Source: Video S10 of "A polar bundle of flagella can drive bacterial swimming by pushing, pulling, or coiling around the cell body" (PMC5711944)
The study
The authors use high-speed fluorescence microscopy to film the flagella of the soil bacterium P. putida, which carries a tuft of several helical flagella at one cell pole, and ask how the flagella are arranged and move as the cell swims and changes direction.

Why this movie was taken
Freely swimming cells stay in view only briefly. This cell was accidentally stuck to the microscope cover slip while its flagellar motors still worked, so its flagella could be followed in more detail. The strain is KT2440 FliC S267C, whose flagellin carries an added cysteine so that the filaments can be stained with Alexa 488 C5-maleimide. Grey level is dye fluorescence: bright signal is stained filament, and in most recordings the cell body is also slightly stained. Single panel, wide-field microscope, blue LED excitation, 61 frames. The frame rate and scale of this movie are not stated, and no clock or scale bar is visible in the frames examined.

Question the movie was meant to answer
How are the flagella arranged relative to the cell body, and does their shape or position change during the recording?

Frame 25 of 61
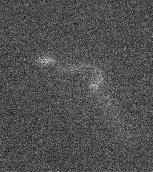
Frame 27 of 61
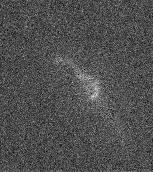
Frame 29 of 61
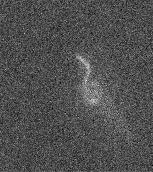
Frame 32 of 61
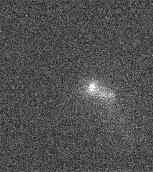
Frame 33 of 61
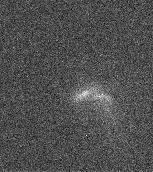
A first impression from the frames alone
An extended polar bundle collapses and becomes a lasting, rotating coil along the body of a stuck cell. Seen: one long undulating bundle (frames 1-21) loses its outer end, gathers at the presumed pole (25-32), passes through an arch and a three-limbed shape (33-35), and ends as paired oblique crossings over the faint band (41-61) without re-extending. Inference: the tuft wraps around the body. The background says only that flagellar arrangement was the question. A switch between two stable arrangements would give a polar swimmer a further propulsion mode besides pushing and pulling. The coil lasts through more than two of its own cycles, so it is not a brief buckle. Turns behind the body are not seen, so a coil lying beside it is not strictly excluded.

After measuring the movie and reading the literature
Stuck bacterium wraps its flagella around itself
A bacterium stuck to glass folds its outstretched bundle of flagella back from the base until it lies as a slowly rotating coil along the cell body. This is the pull-to-wrapped switch that the authors made the movie to show.

What cannot be tested comes first: with one focal plane, this movie cannot show whether each turn passes behind the body, and it says nothing about what triggers the switch. The record is one event in one cell.

P. putida carries its flagella as a tuft at one pole. Here the cell body is fixed to the glass and stays as a faint band, while the tuft changes its arrangement.

The first reader saw this correctly. For 21 frames the tuft is a long, narrow, undulating bundle pointing away from the pole. From about frame 23 it bends close to the pole, draws in, loops, and passes through an arch and a three-limbed shape; from about frame 39 it forms a coil over the body. Signal on the polar side falls to background by frames 31-32 and does not return, while signal over the body roughly doubles. Total signal does not drop and no frame is repeated, so bleaching, breakage or splicing does not explain it. The coil's crossings move from the flagellated pole along the body and recur every 9 frames for about two and a half cycles; shuffled frames and empty regions do not.

Matching frames to the times in Fig. S2 gives 2.5 ms per frame (inferred), so the coil turns at about 44 Hz. The extended bundle seems to turn at about 140 Hz with waves running toward the body, but this is close to the sampling limit and could be aliased. An unreversed motor fits both wave directions; that is inference.

Of five other movies opened, two contain the same switch: a free swimmer (S9) and a stuck cell (S13). S12 and S13 also show unwrapping. The puller movie shows only extended bundles in sampled frames. The stuck recordings may be of one cell. The free swimmer speaks against a sticking artefact.

None of this is new. The supplement describes this very movie as the pulling-to-wrapped transition of an immobilized cell, and Fig. S2 displays it with a cartoon of the coil around the body. The paper reports slower swimming when wrapped, about 50 Hz rotation wrapped against 200 Hz pushing or pulling, and the share of runs and transitions. Later papers extend it to the stators needed for wrapping and to other bacteria. The finding is real, rightly interpreted, and is the source paper's own main result.

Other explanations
1) Coil lying beside the body and not encircling it: about 0.03. For: wide-field, no depth, and the coil is displaced to one side in its distal half (a check profile). Against: crossings recur with a fixed period over the band; the free swimmer S9 folds its bundle onto the body, and Fig. 2A shows signal around the body outline. 2) Sticking artefact with no counterpart in free cells: about 0.01. Against: S9; the paper counts wrapped runs as 9% of 794 runs and pull-wrap as 19% of 80 transitions. 3) Focus change, bleaching or breakage: under 0.01. Against: total signal rises, the band stays in place, folding is continuous over frames 23-41. 4) Short-lived buckle: excluded for the filmed interval (about 2.5 coil cycles, no re-extension); lasting beyond frame 61 is not seen here.

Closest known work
PMC5711944 (opened): same movie and same claim; nothing is left as new. PMC9374775 (opened): author correction, changes only the Fig. 2 scale bar. PMC9765564 (opened): P. putida push, pull and wrapped modes; adds the need for the MotAB stator; cites wrapping in Shewanella putrefaciens, Burkholderia, Campylobacter jejuni and P. aeruginosa. PMC6158295 (opened): extended and wrapped bundles with filmed transitions in bipolar Helicobacter suis; different species, unlabelled. PMC9021275 (abstract opening only): model of push, pull and wrapping in lophotrichous cells. PMC7332011 (abstract opening only): C. jejuni motility with flagella at both poles.

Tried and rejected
Duplicate frames, background drift, saturation and signal loss: none explains the change. Results that do not help or go against: lateral profile of the averaged coil is inconclusive on encirclement and lies to one side distally; line angle of the crossings varied from 12 to 51 degrees with low coherence, so handedness is not claimed; autocorrelation of the extended bundle alone was weak (0.25 at lags 3 and 6), and its spectrum has power in the opposite wave direction too (about 29% for intensity, 24% for centroid); S13 wrapped coil repeats every 12 frames, not 9, at the end, and its first 100 frames repeat less cleanly (0.40 at lag 3, 0.33 at lag 12), so coil speed is not fixed if frame rates match.

